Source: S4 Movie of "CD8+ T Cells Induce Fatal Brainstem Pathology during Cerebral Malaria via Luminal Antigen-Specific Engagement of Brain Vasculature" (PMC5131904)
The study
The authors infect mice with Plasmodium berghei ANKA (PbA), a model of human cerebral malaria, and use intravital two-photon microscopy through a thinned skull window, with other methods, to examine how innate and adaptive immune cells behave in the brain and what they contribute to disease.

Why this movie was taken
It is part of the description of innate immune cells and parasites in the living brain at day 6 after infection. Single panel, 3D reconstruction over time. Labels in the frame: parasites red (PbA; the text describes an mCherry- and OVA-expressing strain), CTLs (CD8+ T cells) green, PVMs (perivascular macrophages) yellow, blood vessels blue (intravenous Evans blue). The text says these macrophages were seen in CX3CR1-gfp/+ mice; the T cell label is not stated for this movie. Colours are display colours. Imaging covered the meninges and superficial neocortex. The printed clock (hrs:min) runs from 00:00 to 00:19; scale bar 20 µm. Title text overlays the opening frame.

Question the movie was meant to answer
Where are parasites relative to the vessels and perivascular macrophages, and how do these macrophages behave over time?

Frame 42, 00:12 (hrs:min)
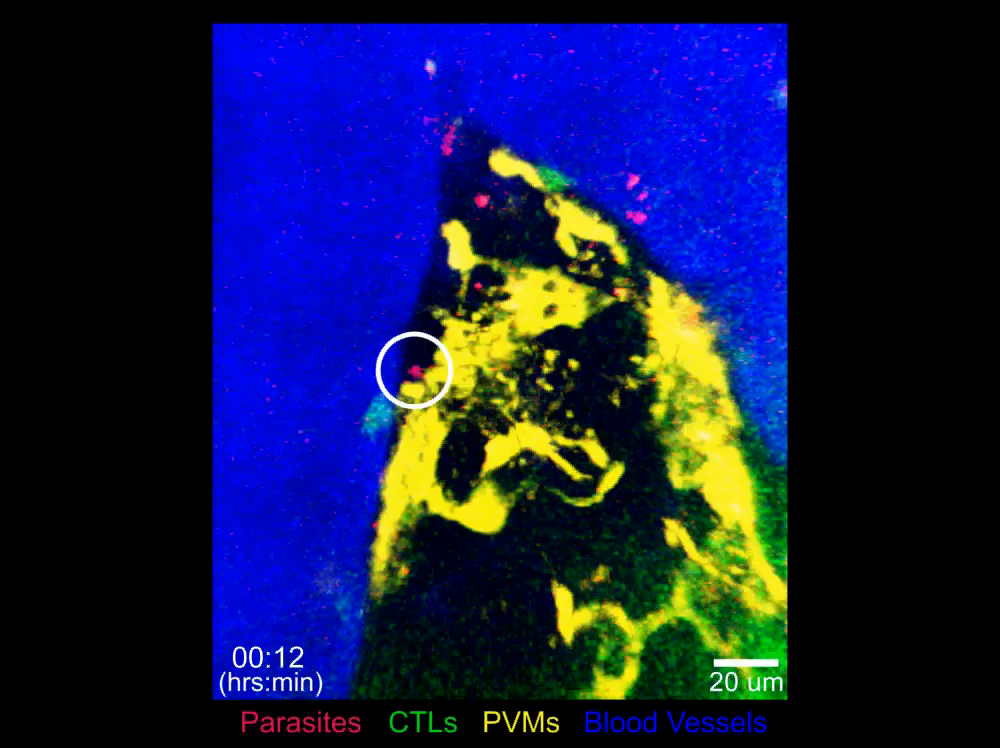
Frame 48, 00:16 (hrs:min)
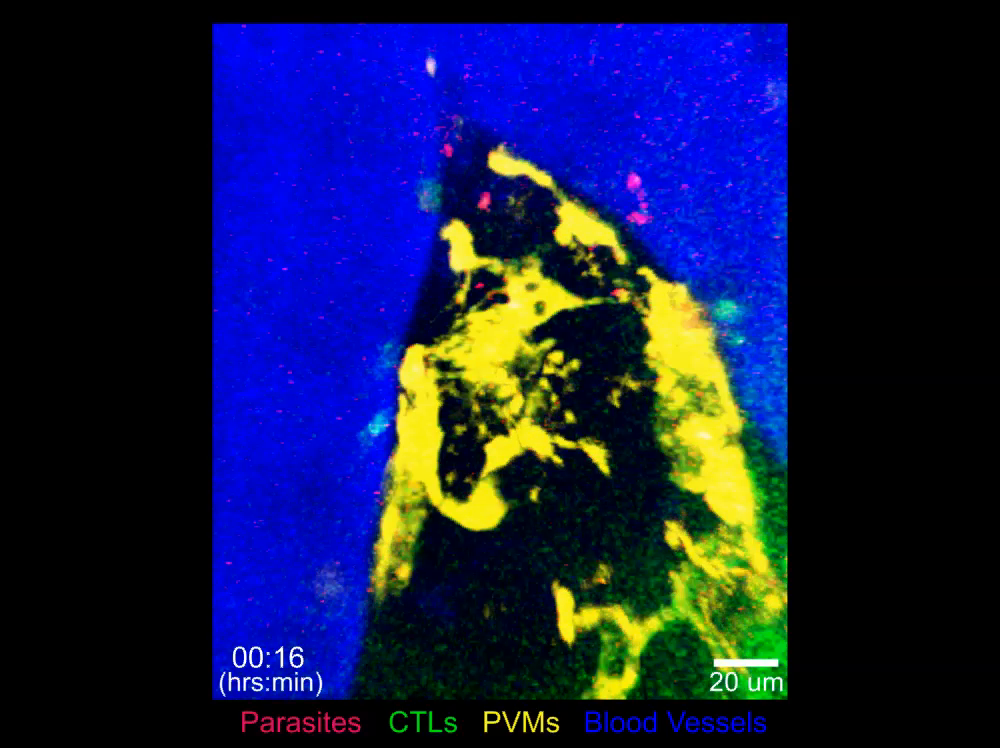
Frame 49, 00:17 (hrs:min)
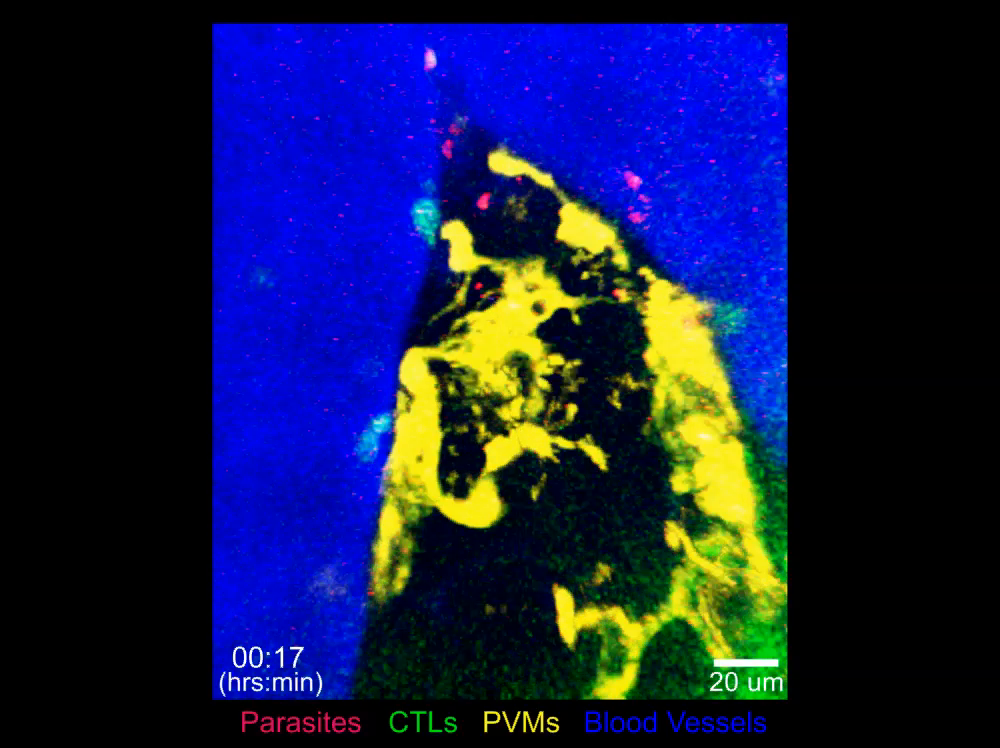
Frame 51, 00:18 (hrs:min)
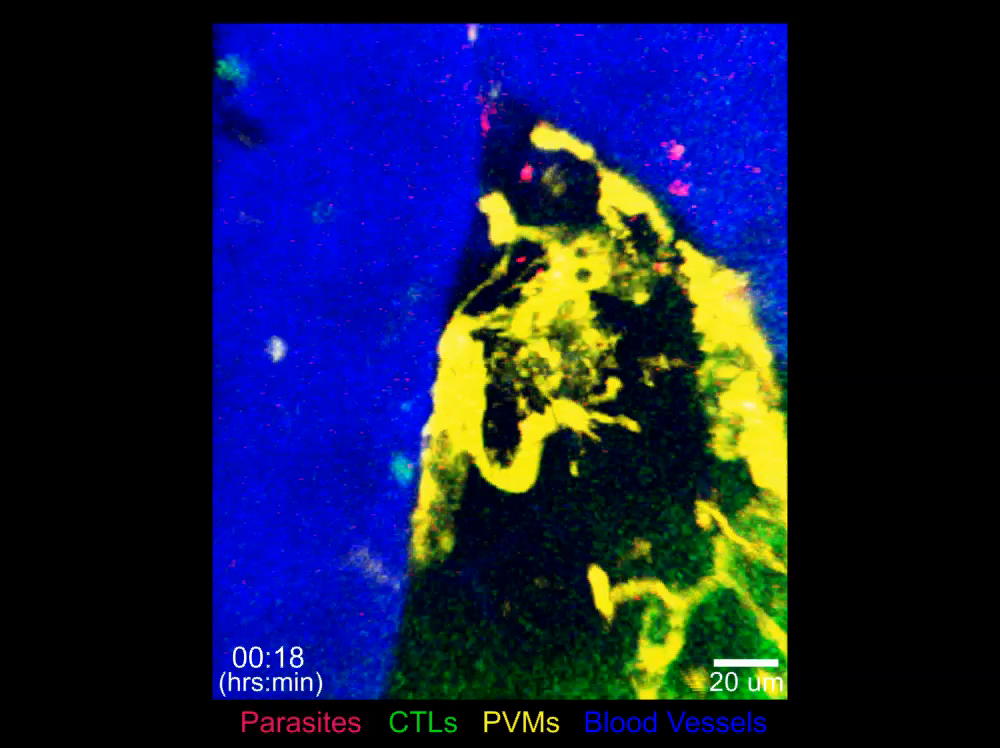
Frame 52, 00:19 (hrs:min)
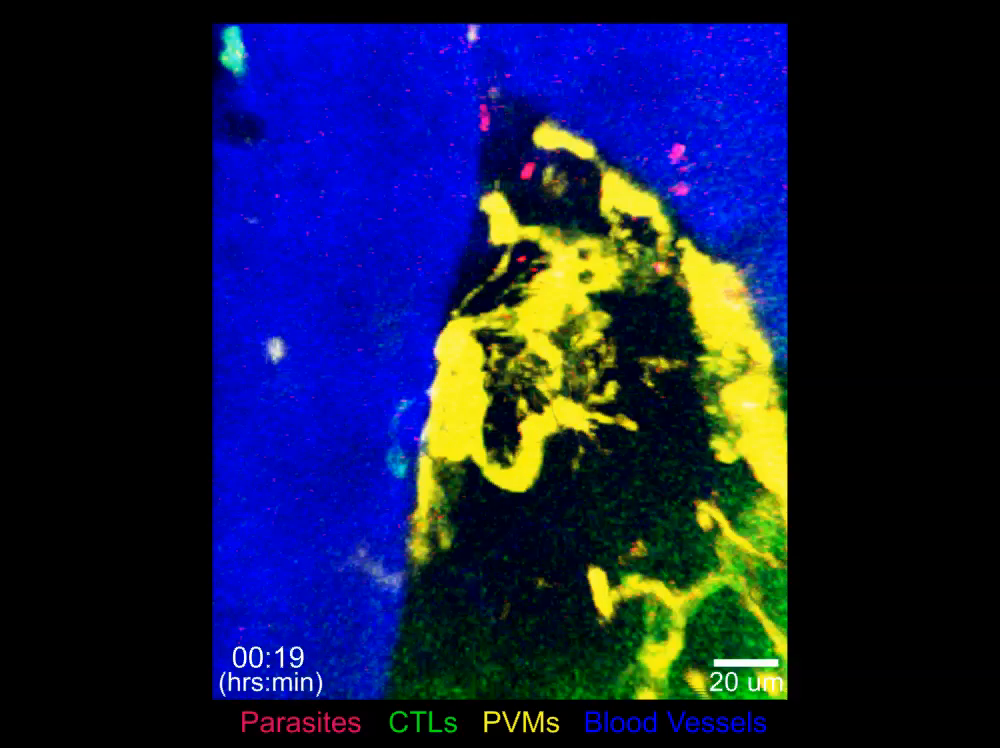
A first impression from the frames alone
A third macrophage sends thin strands to the capture site, closing off a pocket that holds parasite spots. Seen: a short stub on this cell lengthens into fine strands from 00:12–00:14. By 00:18 a thin process runs along the wall to the rounded head, and another edge meets the central cell. The pocket between them still contains parasite spots. Inference: the cells may join into a barrier that isolates material before uptake. The strands may instead be trailing fibres pulled from cells already in contact.

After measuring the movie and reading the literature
Macrophage strand nears parasite-capture site, seals nothing
In one event in one movie of a malaria-infected mouse brain, a small macrophage lobe beside a vessel lengthens a thin strand from roughly 2-9 to about 17-23 micrometres within eight minutes, towards the macrophage that has just covered a parasite; an unbroken link is seen in only 1 of 20 time points, and no sealed pocket is seen in any.

At day 6 of experimental cerebral malaria, this movie follows macrophages in a wedge of tissue beside a large vessel as one parasite spot is covered. The first reader saw a small macrophage send strands to the capture site and suggested that a pocket holding parasites was being closed off.

The evidence against comes first. The strand joins its base to the covering head in 1 of 20 time points, and only at a low threshold; at the next time point it is broken. The pocket is sealed in 0 of 20, while the same test reads the visible bridge above it as closed. The tests that would settle cell identity, depth or fusion need raw stacks and dyes and could not be run.

What is seen is one strand that lengthens. A stub is present from 00:00, reaching 1.9-6.7 um during the first nine minutes. It reaches 11 um at 00:12, 13-17 um at 00:14-00:16 and 18.6 um at 00:17, or 23.3 um at the lower threshold. A parallel path nearer the vessel stays at or below 2.2 um in all 20. The field is laterally registered up to then. It jumps about 15 um before 00:18, so growth is not a product of the jump, but the one joined frame may be.

At 00:10 the edge of the central macrophage lies at the stub tip, joined only at the low threshold, and then moves off towards the parasite along the same path. The strand appears behind it. This suits a trailing fibre, as the reader suspected. The outer part, however, is near zero at frames 45 and 48 and then fills, which suits renewed extension or a fibre previously out of view. I prefer trailing followed by extension, at about 50%; the mechanism is inference. Cultured macrophages make thin links by protrusion, and dislodgement is the other proposed route.

The parasite spot in the pocket stays in place with no trend in size in 20 of 20, whereas the circled spot disappears once covered. The small 'third macrophage' is bridged to the central cell from the start and may be its lobe. Enclosure after 00:19 is untested.

The source reports two macrophages projecting processes and enveloping the parasites, with no strand or pocket. Figures 1-3 and S2 do not show these cells. A review describes such cells surveying the vessel wall with motile processes. Neither of the two other movies opened shows these macrophages. This is one small event of known behaviour.

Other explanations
(a) Purely trailing or retraction fibre, 0.2. FOR: strand appears just behind the departing edge. AGAINST: outer part near zero at 45 and 48, then fills; a fibre below detection would escape this.
(b) Depth or registration change reveals strands already there, 0.2. FOR: 15 um jump immediately before the only joined time point; larger yellow change at frame 39. AGAINST: reach grew from at most 6.7 to 18.6 um at threshold 50 before the jump in a laterally registered field.
(c) Cells join into a barrier isolating parasite material before uptake, 0.05. FOR: the cells and strand outline a pocket at 00:18. AGAINST: sealed in 0 of 20 while the bridge control reads closed; link broken in frame 52; spot not altered in 20 of 20. The recording stops at 00:19.
Other, 0.05. Identity caveat: the 'third macrophage' is bridged to the central cell from frame 24 on (control values 65-205), so it may be a lobe of that cell.

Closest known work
Nearest: PMC5131904 (source, opened): same event; two macrophages project processes and envelop parasites. Left as new: one later strand from a small lobe towards the covering head, joined in 1 of 20 time points.
PMC11072469 (opened): review saying perivascular myeloid cells survey the abluminal wall with motile process extensions and that PVMs engulf PbA; same behaviour, no strand between cells in the passages read.
PMC5561213 (opened): cultured macrophage nanotubes arise by protrusion, with cell dislodgement the other proposed route; same two candidate mechanisms, different setting.
PMC9503817 (opened): zebrafish macrophages form a honeycomb sealing a brain wound; a real barrier, unlike here.
PMC8525634 (opened): microglial processes seal gaps in the glia limitans; different cell and setting.
PMC4643016 (opened): CX3CR1-GFP mice in cerebral malaria; passages read concern flow cytometry, T cell motility and depletion.
PMC13171100 (opened): meningeal macrophage calcium imaging; nothing on strands in passages read.
Search only: PMC4102563; PMC8648768, which cites macrophage cloaking.

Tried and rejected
Correlation alignment returned no output; replaced by template matching. First pocket test uninformative because its window always leaked to the vessel; replaced by the bottleneck test with a bridge control. Cell labelling by connected components failed at the central seed, so it is not used. Straight-path length in a check gave 3.2 um for frame 51, which spoke against a continuous strand; rechecked with a corridor test, which confirmed the break at threshold 50 and a link only at 30. The earlier claim of growth to 27 um is therefore withdrawn. The path control in a check is not clean by coverage in 51-52 (0.61, 0.47), but its reach stays near 2 um. The second pass of the movie is a loop, not a repeat. Literature searches on cloaking and shared phagocytosis gave no closer match.

